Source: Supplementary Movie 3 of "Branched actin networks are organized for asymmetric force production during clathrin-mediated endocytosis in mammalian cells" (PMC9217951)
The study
The authors genome-edit human induced pluripotent stem cells (WTC10 line) so that endocytic proteins carry fluorescent tags at their normal expression levels, then image fixed and living cells to learn where and when branched actin assembles relative to endocytic sites.

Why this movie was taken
It gives a higher-resolution live view of actin and dynamin than the authors' TIRF movies. Untreated "ADA" cells are filmed at the ventral plasma membrane by Airyscan2 confocal microscopy. Red is DNM2-tagGFP2 (dynamin2, marking the neck of the forming vesicle and its scission); cyan is ARPC3-HaloTag with JF635 ligand (an Arp2/3 complex subunit, marking branched actin). The cells also carry AP2M1-tagRFP-T (coat), not shown here. Single merged panel; the white box marks the region used in a figure. One frame per 0.2 s for 3 min (clock 0.0 to 180.0 s); about half of the file's frames look like repeats. Scale bar 5 µm.

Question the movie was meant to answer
How are the ARPC3 and DNM2 signals arranged relative to each other in space and time at endocytic sites?

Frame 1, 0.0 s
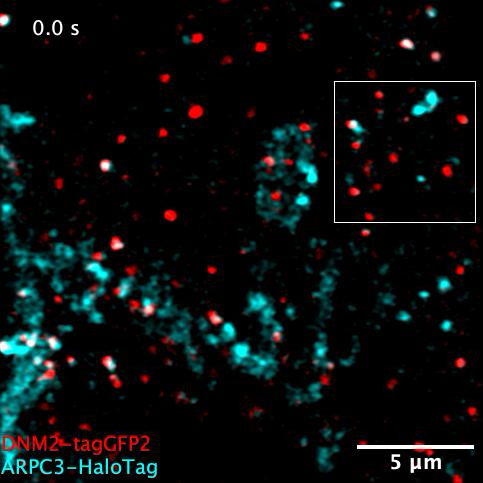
The ventral membrane of this stem cell takes up cargo through clathrin-coated pits. AP2 and clathrin (not shown here) build and bend the coat, then dynamin2 assembles around the narrowing neck and uses GTP hydrolysis to cut the vesicle free. In other work, Arp2/3, activated by N-WASP, nucleates branched actin at some pits, and its growth helps push the membrane inward against tension. The movie asks whether ARPC3 appears before, with or after DNM2, and whether it surrounds the neck or sits to one side.

At the start, the sites are unsynchronised. Many DNM2 spots carry no detectable ARPC3, so these pits may be at an earlier stage or may need little branched actin. Others overlap with ARPC3, and in several, including one in the boxed region and a few near the large actin network, ARPC3 is displaced to one side of DNM2, hinting at asymmetric assembly. A single frame cannot give their order.

ARPC3 also fills broad, lacy patches much larger than a pit, probably cortical or protrusive actin networks, so DNM2 lying within them may overlap by chance. Compact ARPC3 spots without DNM2 could be sites after scission or actin unrelated to endocytosis.

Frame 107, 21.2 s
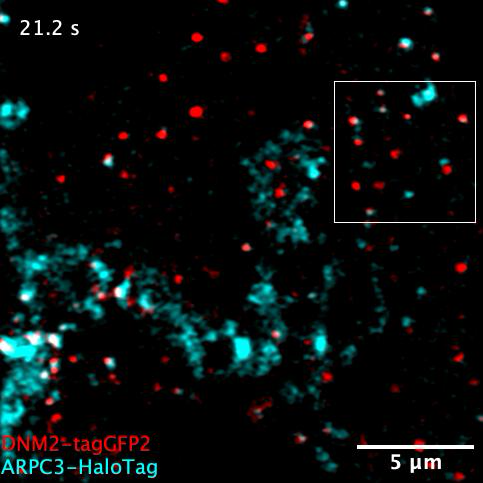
Individual pits are now finishing while others start, and the sites differ in how much branched actin they use. A bright DNM2 spot in the open membrane left of the lacy patch wanders about 1 µm over 14 s, then fades by 21 s with no detectable ARPC3. Such mobility suits a released vesicle or other moving dynamin-bearing membrane better than a fixed neck, so it need not be an actin-free scission. Near the large network, a DNM2 spot carries ARPC3 on one flank from the first seconds; the two draw apart after 10 s, and by 21 s DNM2 is essentially gone, leaving dim ARPC3.

Another site builds up between these networks, with weak DNM2 and ARPC3 already overlapping when first clearly visible, so their order is unresolved. At two upper-edge sites ARPC3 now outweighs DNM2, suggesting that actin can outlast dynamin. Within the box the reverse occurs: an ARPC3 flank shrinks by about 18 s while its DNM2 stays, so one-sided actin can turn over before dynamin leaves.

The lacy networks remodel over seconds, and several isolated ARPC3 spots fade, consistent with rapid actin turnover. The largest DNM2 spot persists, perhaps a long-lived plaque or cluster.

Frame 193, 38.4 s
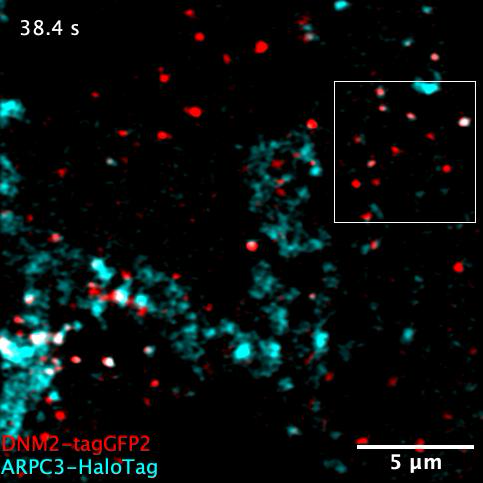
Several pits now show an order: DNM2 is present first, ARPC3 builds up later, or ARPC3 outlasts DNM2. At the right side of the box, a DNM2 spot with little ARPC3 gains a strong overlapping signal by about 33 s. Left of the lacy patch, a paired site loses most of its DNM2, leaving ARPC3 that dims by 38 s, and the ARPC3-rich upper-edge site loses its remaining DNM2 by about 34 s and then fades. This fits a late burst of branched actin around scission, followed by disassembly, though scission itself is not seen.

One site runs the other way. Below the large network, a DNM2-only spot fades as ARPC3 appears from about 33 s, shifted roughly 0.7 µm, and DNM2 joins this new ARPC3 only by about 38 s. Late actin moving a pit would not need fresh dynamin, so a neighbouring pit whose ARPC3 became visible first is more likely.

The site between the networks strengthens in both signals, with ARPC3 toward one edge. Near the upper edge, a DNM2 spot enlarges without detectable ARPC3, so actin use still varies. The bright paired site below the large network persists, perhaps stalled or reused.

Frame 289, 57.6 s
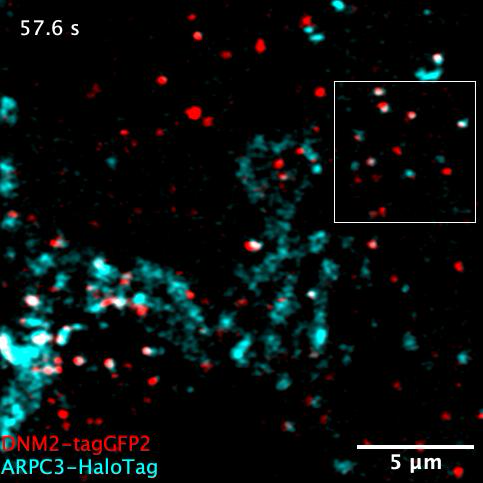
Branched actin is now building up asymmetrically at several pits. At the site between the networks, DNM2 stays on one side while ARPC3 strengthens toward the lacy patch, stretching the pair over about 20 s. Probably Arp2/3 is nucleating filaments on one flank of the neck, pushing or bending it sideways, though actin from the nearby network could contribute.

Just below the lacy patch, a DNM2 spot gains ARPC3 from about 51 s, roughly doubling it by 57.6 s while DNM2 holds steady. The bright site at the right of the box loses about 40% of its DNM2 between 42 and 50 s while ARPC3 stays high, but DNM2 is not gone. Both support DNM2 first and ARPC3 rising late.

One site complicates this order: below the large network, the ARPC3-rich spot gains much more DNM2 at about 48 s, and its ARPC3 then draws out into a tail on one flank. A post-scission remnant alone therefore does not explain it; a new or neighbouring pit is possible. At the upper edge of the lacy patch, a large DNM2 spot present since the start vanishes between about 54 and 57 s without gaining ARPC3, so losing dynamin does not always involve detectable branched actin.

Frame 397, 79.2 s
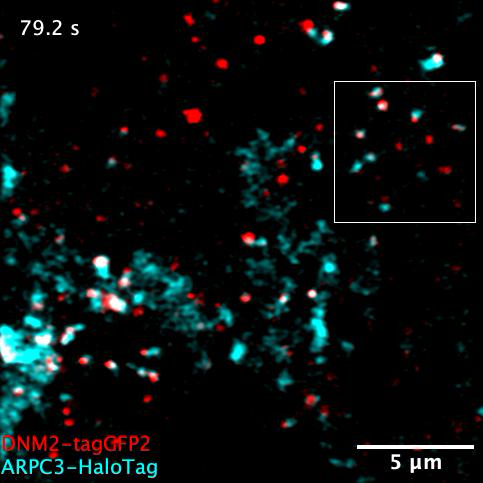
Branched actin is again joining pits that already carry dynamin, off to one side. Below the large network, a DNM2 spot with weak flanking ARPC3 at 57.6 s about doubles its ARPC3 by 74 s while DNM2 stays high. From about 72 s a second ARPC3 spot builds roughly 0.5 µm away and gains its own DNM2 from about 76 s, so the trailing arrangement at 79.2 s is probably two neighbouring sites, not one actin tail. At the box's lower edge, weak DNM2 fades by 66 s while ARPC3 rises about 0.4 µm away.

Between the networks, the stretched pair separates to roughly 0.6 µm. The far end loses its DNM2 between about 68 and 80 s while its ARPC3 stays bright, and DNM2 persists at the other end. Probably a vesicle was released beside a second pit or plaque, but actin drawing away from a stalled neck would look similar.

The order is not universal. Two ARPC3-rich upper-edge sites and one in the open membrane gain DNM2 afterward, and DNM2 strengthens at one end of an elongated ARPC3 patch in the large network. At the right of the box DNM2 recovers by about 62 s while ARPC3 falls by nearly half. New pits may be forming beside leftover or cortical actin, or early DNM2 may have been undetectable.

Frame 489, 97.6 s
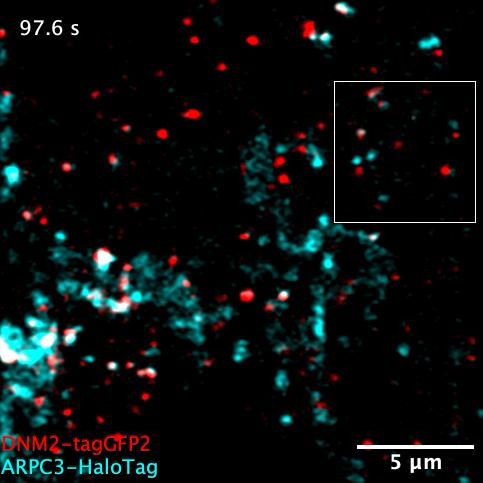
Several pits are passing through the late stage, in which dynamin leaves before branched actin is dismantled. Just below the lacy patch, the spot that had gained ARPC3 on existing DNM2 loses its DNM2 between about 81 and 86 s; its ARPC3 stays compact until about 90 s, then fades by 96 s. Below the large network, two paired sites lose most of their DNM2 by about 94 s; their ARPC3 remains, then dims at one, while a bright pair between them keeps both. This fits Arp2/3 outlasting scission, although release is not visible.

One-sided actin can also turn over without dynamin leaving. At the bright site atop the large network, the ARPC3 tail shortens after about 91 s while DNM2 stays strong, probably because this long-lived site repeatedly assembles actin.

Within the box, an ARPC3 spot shifts about 0.3 µm away from weak DNM2 at its edge, and that DNM2 is brighter by 97.6 s. The actin may be carrying a released vesicle, or growing at one end and disassembling at the other beside a new pit. At the right of the box, ARPC3 and DNM2 likewise draw about 0.35 µm apart from 85 s, then fade together. Between the networks, DNM2 shrinks while the separated ARPC3 dims after about 88 s, leaving its fate unresolved.

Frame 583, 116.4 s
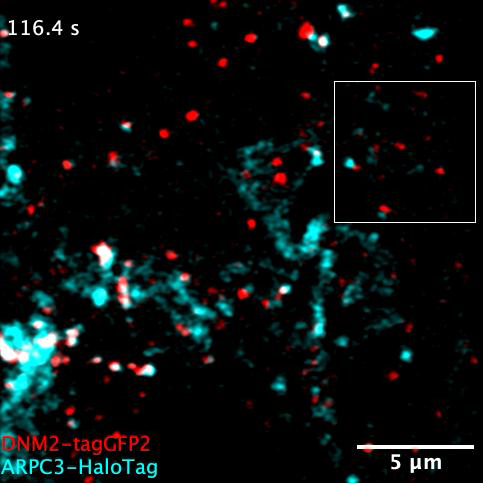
Pits are still passing through the late stage on their own schedules. At the top of the box, a mixed site loses DNM2 by about 107 s, leaving dim ARPC3. Within the large network, a mixed spot loses DNM2 by about 110 s while its ARPC3 condenses into a bright, compact body. The first fits actin disassembling after scission; the second could be continued nucleation or unrelated cortical actin. Between the networks, the DNM2 left after the pair separated disappears by about 103 s, and the separated ARPC3 is nearly gone by 110 s.

One-sided assembly recurs. In the open membrane, DNM2 roughly doubles before ARPC3 does: modest ARPC3 builds on one flank from about 106 s. Below the large network, ARPC3 gathers at the outer end of a DNM2 chain, probably by local Arp2/3 nucleation beside one of several neighbouring necks.

At the box's lower edge, an older ARPC3 spot fades by about 110 s; DNM2 then strengthens, and weak ARPC3 reappears beside it by about 114 to 116 s, probably a new pit recruiting actin. Several DNM2-only spots persist throughout, so dynamin can remain without detectable branched actin. Near the upper right, ARPC3 dims and then rebuilds without overlapping DNM2, so this actin turnover may not be endocytic.

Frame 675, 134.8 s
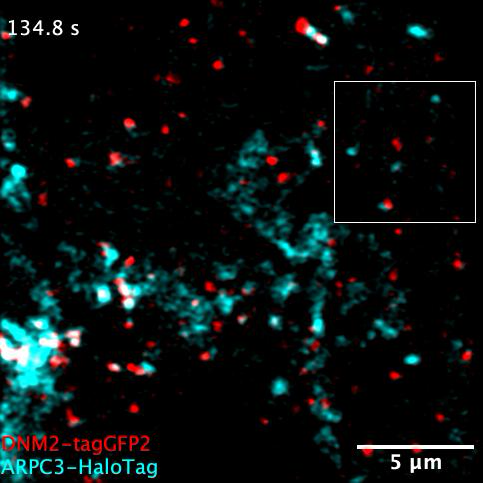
The long-lived site atop the large network is now losing its dynamin. DNM2 overlapped ARPC3 strongly until about 122 s, then shrank to a faint rim by 134.8 s, leaving ARPC3 on the opposite flank. In the chain below the network, the outer end likewise loses DNM2 by about 132 s while ARPC3 remains there and the other DNM2 spots persist. Between the networks, a mixed spot loses most of its DNM2 after about 126 s and leaves spread-out ARPC3. All three fit one-sided actin outlasting dynamin, probably around scission, though dynamin turnover at a plaque is possible at the first.

The largest DNM2 spot, present since the start in the open membrane, collapses between about 126 and 130 s without gaining detectable ARPC3. A structure holding dynamin for over two minutes was probably a plaque, cluster or non-pit membrane, and its loss needed no visible branched actin.

Elsewhere actin is joining established dynamin. At the upper edge, ARPC3 beside a DNM2 body tens of seconds old begins to strengthen after about 120 s. At the open-membrane site DNM2 keeps rising while modest ARPC3 stays with it, so this pit has not reached its late stage.

The compact ARPC3 body in the large network regains DNM2 from about 122 s, so it is not simply a post-scission remnant; reuse or a neighbouring pit could explain it.

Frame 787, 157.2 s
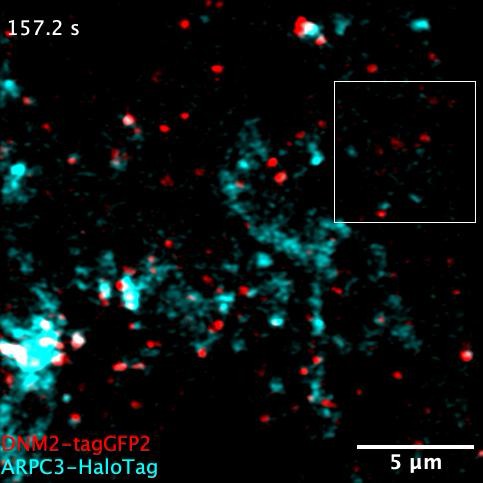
Branched actin is now building strongly on dynamin that was there first. At the upper edge, ARPC3 on one side of the long-lived DNM2 body grows from weak to bright between about 134.8 and 156 s while DNM2 stays high. In the open membrane left of the lacy patch, another persistent DNM2 spot about doubles its ARPC3 by 156 s. Its neighbour is later in the sequence: DNM2 falls by about half between 138 and 156 s while ARPC3 changes little and ends up offset from it, as expected near scission or during dynamin loss.

Within the large network, a mixed cluster loses more than half its DNM2 between about 138 and 150 s. Dense ARPC3 remains, with one DNM2 spot on its flank, but DNM2 partly returns by 157.2 s. Pits are probably reusing this actin-rich zone. At the box's lower edge, DNM2 dims and moves about 0.4 µm round its ARPC3 spot, then brightens on another side, perhaps a pit swinging about its actin or a second pit starting.

Branched actin also turns over independently of DNM2. The chain below the large network loses its ARPC3 end while DNM2 persists, though weaker, and an isolated ARPC3 spot left of the right-edge DNM2 site disappears abruptly by about 146 s.

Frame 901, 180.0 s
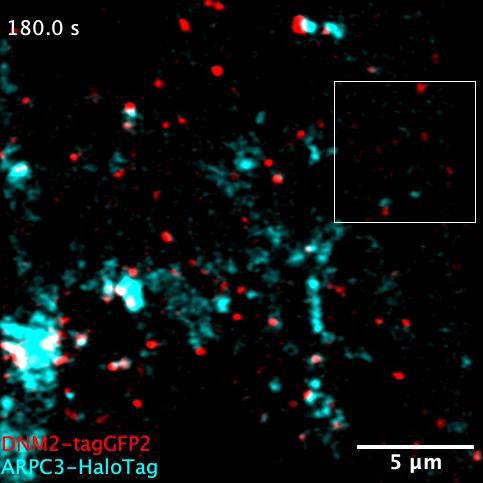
Pits end the movie as they began, unsynchronised, but the two commonest patterns recur. At the long-lived DNM2 site near the right edge, DNM2 declines from about 159 s as ARPC3 becomes clearer; weak DNM2 remains until about 177 s and only dim ARPC3 is there at 180 s, as expected after scission. In the open membrane left of the lacy patch, an overlapping pair splits at about 164 s into two DNM2 spots with ARPC3 between them; the brighter then moves about 0.4 µm outward with ARPC3 on its flank, probably one-sided Arp2/3 nucleation between neighbouring necks. At the upper edge, ARPC3 beside the long-lived DNM2 brightens further, still one-sided.

Exceptions persist. Below the lacy patch, an ARPC3-dominated spot becomes DNM2-dominated by about 168 s, perhaps a new pit at older actin. Nearby, a DNM2-only spot strengthens from about 165 s and remains with little ARPC3.

Cortical actin remodels separately: the band below the lacy patch breaks up while a neighbouring strand becomes denser, and an isolated upper-right ARPC3 spot vanishes without DNM2. Overall, ARPC3 often lies to one side of DNM2 and outlasts it, while which arrives first varies between sites.

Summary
Clathrin-coated pits at this ventral membrane recruit dynamin2 to cut vesicles free. In other work, Arp2/3 nucleates branched actin that helps bend the membrane and complete scission. Here the pits run unsynchronised for 180 s and use different amounts of actin. Some DNM2 spots never gain detectable ARPC3; one at the lacy patch's edge vanishes at 54–57 s and the largest collapses at 126–130 s without it. At others ARPC3 builds on existing DNM2, as at the right of the box by 33 s, below the lacy patch at 51–58 s and at the upper edge after 120 s. The site below the lacy patch gives the clearest full sequence: DNM2 first, ARPC3 added, DNM2 lost at 81–86 s and ARPC3 fading by 96 s, probably around scission, which is not itself visible. Some sites show ARPC3 first or regain DNM2, perhaps because new pits form beside old actin. Meanwhile the cortical networks remodel: the lacy patch loosens and breaks up by 180 s, while the large network becomes denser and gathers DNM2.

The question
The movie answers partly. In space, ARPC3 often lies on one side of DNM2 instead of surrounding it, most plainly at the upper-edge site late in the movie and the open-membrane pair at 180.0 s. The offsets point in different directions, with an average of only about 30 nm against a spread near 150 nm, so a uniform shift between channels does not explain them. This favours asymmetric assembly, as also reported for Arp2/3 in these stem cells (PMC12956820), though neighbouring pits or cortical actin could produce some pairs. In time, the ending is clearer than the start. Of 22 DNM2 spots that vanish cleanly outside the densest actin, 13 carry ARPC3; in 10 of these ARPC3 falls later than DNM2, and the median lag across all 13 is about 7 s. Arrival order varies: DNM2 leads at several sites, but ARPC3 is visible first at others (34–38 s below the large network, 58–76 s at the upper edge and in the open membrane). The coat is not shown, so scission timing is not established and some DNM2-only spots, including one that wanders early on, may not be pits.

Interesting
1. At the upper edge, ARPC3 stays on one side of a DNM2 body, but its amount changes: weak until about 120 s, then rising several-fold by 160–180 s while most DNM2 remains. This could be a stalled neck or plaque that recruits extra one-sided nucleation late. The arrangement and rise are clear; the cause is uncertain. Imaging AP2 and N-WASP together, then inhibiting Arp2/3 with CK-666, would test it.

2. DNM2 and ARPC3 both rise by roughly 40% in the densest part of the large network, gradually from the start. Dynamin may act on actin there, pits may cluster, or this part of the cell may settle closer to focus. I am fairly sure of the accumulation, not its meaning. AP2 imaging and clathrin knockdown would separate these options.

3. DNM2 spots in the box fall from about 12 to 3–6, and ARPC3 falls about fourfold with them, while the count across the whole field does not fall, so uniform bleaching is unlikely. Endocytosis may drop locally, perhaps with tension or adhesion, but the parallel loss of both signals makes local defocus a strong alternative. My confidence is low. Tracking AP2 alongside a membrane marker and a tension probe would test this.

